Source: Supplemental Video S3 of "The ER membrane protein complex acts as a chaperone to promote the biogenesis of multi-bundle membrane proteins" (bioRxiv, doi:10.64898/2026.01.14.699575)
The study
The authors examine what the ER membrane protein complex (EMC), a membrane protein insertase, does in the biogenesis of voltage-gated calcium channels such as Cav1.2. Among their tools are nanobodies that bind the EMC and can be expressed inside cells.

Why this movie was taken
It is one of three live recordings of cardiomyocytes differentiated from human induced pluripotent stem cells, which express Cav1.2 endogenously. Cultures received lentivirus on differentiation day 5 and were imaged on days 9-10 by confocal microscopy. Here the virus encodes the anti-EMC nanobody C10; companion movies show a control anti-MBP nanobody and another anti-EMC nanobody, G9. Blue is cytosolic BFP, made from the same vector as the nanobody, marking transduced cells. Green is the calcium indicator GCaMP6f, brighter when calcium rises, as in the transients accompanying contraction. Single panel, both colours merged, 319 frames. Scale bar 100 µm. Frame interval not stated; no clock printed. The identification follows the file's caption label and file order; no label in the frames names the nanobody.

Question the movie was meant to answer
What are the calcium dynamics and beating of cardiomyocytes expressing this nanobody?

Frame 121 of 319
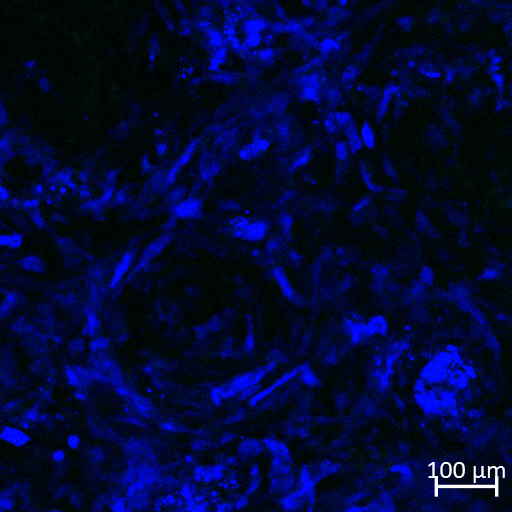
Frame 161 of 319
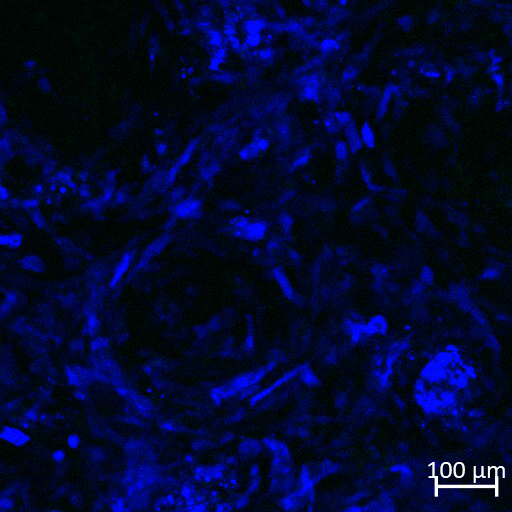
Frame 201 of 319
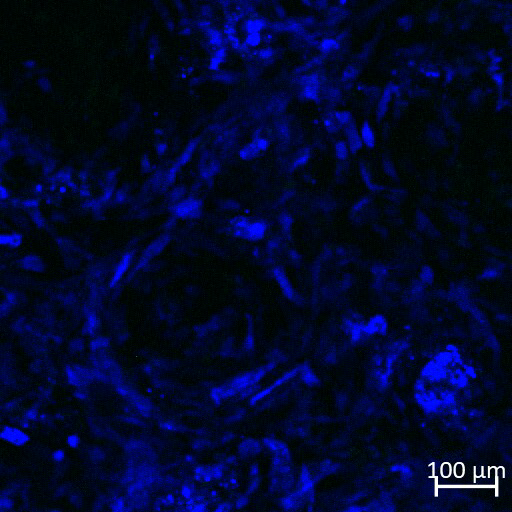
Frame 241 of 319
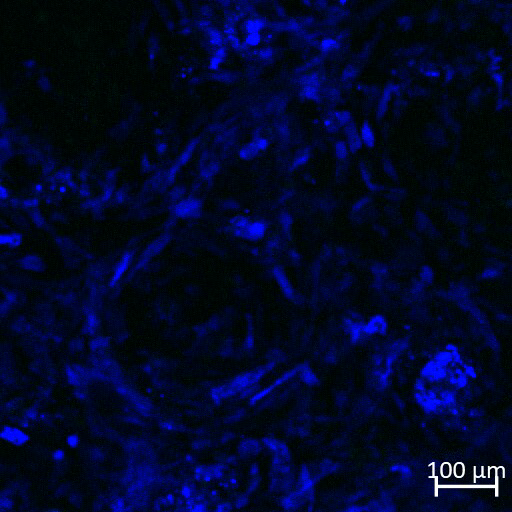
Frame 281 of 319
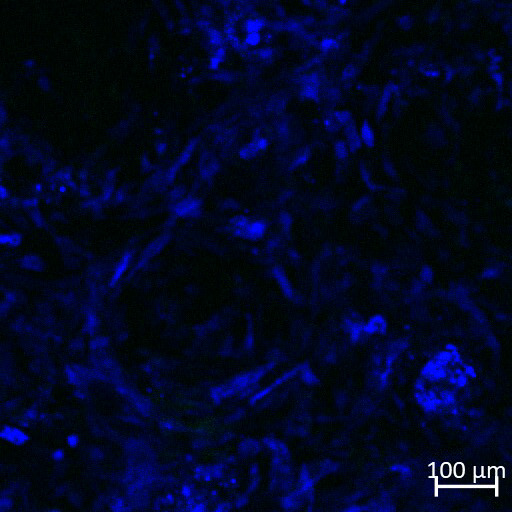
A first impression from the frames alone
One cell shifts from a long wavering rise to a short train of pulses spaced near the control beat interval. Seen: a cell in this patch rises at about 94-110, weakly at 133-138, and then as three short pulses near frames 179, 183 and 187, about four frames apart. According to the earlier notes, control cells flash about every five frames. Inference: the train could be residual cardiac automaticity in a cell that kept enough Cav1.2 to fire briefly, unlike the slow events elsewhere. The field may therefore hold two kinds of calcium event, brief beat-like ones and prolonged ones. Three pulses in one cell is a small sample, and equal frame rates in the two recordings are assumed.

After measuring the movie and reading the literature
Neighbouring cells share brief calcium bursts, not beats
In one heart-cell culture whose calcium-channel assembly was blocked, a small patch of neighbouring cells lit up together in one short calcium burst; one cell pulsed three times, but its pulses were wider than control heartbeats, did not reset between peaks, and came with no detectable local movement.

What cannot be settled comes first: no drug, marker or channel measurement exists for this cell, so the cause of its pulses is untested.

The three pulses are real. In the C10 movie a small spot brightens at frames 179, 182-183 and 187-188, about doubling at the first pulse, with dips 12-18 times noise. Drift, flashes and repeated frames do not account for it.

Two parts of the first reading fail. The spot does not change behaviour: its earlier event at 94-110 is a four-peak train with gaps of 3, 5 and 3 frames, and the later gaps are 3 and 5. Nor does it act alone. Four spots are automatically detected in the window, and 4 of 4 lie within 100 pixels (p 0.0004, box chosen afterwards). Nearby events coincide across the whole movie more than shuffling allows (14 pairs against 4), and likewise in G9 (81 against 28). One strong neighbour joins 4-5 frames late.

Is it residual beating? Control rhythm peaks at 2.51 frames, with local gaps of 2-3 or 5; frame-rate settings were identical. In 396 control patches of matched dimness, none has a median pulse width of 1.9 frames or a median trough of 25% of peak. The spot's pulses last 1.3-3.4 frames and its calcium stays at 25-51% in 5 of 5 gaps. Local tissue shifts at most 0.04 px during its pulses, whereas 190 of 196 control crops exceed 0.1 px. One spot at the G9 edge fires one-frame pulses that reset fully, so the measurement can recognise beat-like firing in an anti-EMC culture.

Against this reading: it is one well-resolved cell with seven pulses; two of them are narrower than 1.9 frames; each of its gaps occurs in control; neighbours correlate only weakly in the first burst; and its BFP is merely average. An immature, weakly transduced, slowly clearing cardiomyocyte that drives its neighbours is not excluded. I give a slow, locally shared non-beat burst 60%.

Fig. 4C-E plots residual peaks and amplitudes without separating event types; Fig. S6 contains no cardiomyocyte data. Because beating is defined by calcium peaks, such bursts could be counted as slow beats (inference). The nearest known case is slow nifedipine-insensitive oscillation in the pre-beating mouse heart (PMC5059139). What is left as new is local coordination in an EMC-blocked human culture, a modest case to test with nifedipine, NCX1 and gap-junction blockers and a cardiomyocyte marker.

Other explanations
1) Residual Cav1.2-driven beating in an escaping cell (18%). FOR: gaps of 3 and 5 frames; BFP in the footprint only field-average (52 against median 51), in a dim gap between bright cells, so possibly weakly transduced; 1 dim-BFP spot at the G9 edge (12 against median 21.5) does fire about 55 mostly one-frame pulses that reset fully. AGAINST: widths, troughs and no local motion; silent after the second burst, although bleaching could hide weak later events.
2) A burst from one pacemaking cell conducted to coupled immature cardiomyocytes with slow calcium removal (18%). FOR: common start and end; slow removal would give wide pulses and plateaus without any change of trigger. AGAINST: unequal waveforms, and D delayed 4-5 frames over about 133 um; control patches light within one frame. Not excluded.
3) Artefact: flicker, focus, drift, scattered light (4%). AGAINST: flat neighbour trace, no shift, separated patches with different waveforms. Bleaching is real (green mean 13.8 to 7, blue 76 to 35) but cannot make pulses.

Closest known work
Nearest: PMC5059139 (Tyser 2016, passages opened): slow asynchronous calcium oscillations in single cells of the pre-beating mouse cardiac crescent, variable in frequency and duration, unaffected by nifedipine and blocked by NCX1 inhibitors. Same: sparse, slow, variable events in early cardiac tissue. Differs, and left as new: human iPSC culture with EMC blocked, and local coordination with pulses on a raised level (1 clear cell). Sensitivity to these drugs is untested here, so sameness of mechanism is not shown.
PMC7434870 (passages opened): RYR2-null iPSC cardiomyocytes show frequent releases at raised diastolic calcium. Same: pulses on a raised level. Differs: RYR2 loss, cells about day 80, replated.
PMC3069979 (passages opened): nifedipine abolishes whole-cell transients in iPSC cardiomyocytes; IP3 contributes. Differs: no bursts among neighbours.
PMC7771078 (passages opened): calcium rises spreading from a laser-killed cell to neighbouring myocytes and fibroblasts. Same: local spread; differs: injury-triggered.
PMC12871136: PMC copy of the source preprint (search hit; read by DOI).

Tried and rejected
Shift from long rise to train: rejected (2 of 2 bursts are trains). Single-cell event: rejected. Two clear event classes: not seen; widths run 1.8-9.5 frames (10-90%) in C10 and 1.1-9.1 in G9, the short G9 end coming largely from 1 edge spot. No formal bimodality test was run. Trains unique to this spot: not so; closely spaced peaks (6 frames or less) occur in 4 of 32 C10 spots, though only this one has three or more in a burst. Whole-field traces miss sparse events while detecting control beats, so local traces were used. The slow-event filter gave 24 regions in C10, 101 in G9, 12 in control; its sensitivity in beating control tissue was not calibrated. Physical frame interval: not available. Nifedipine, NCX1 or gap-junction tests: cannot be run on the file.

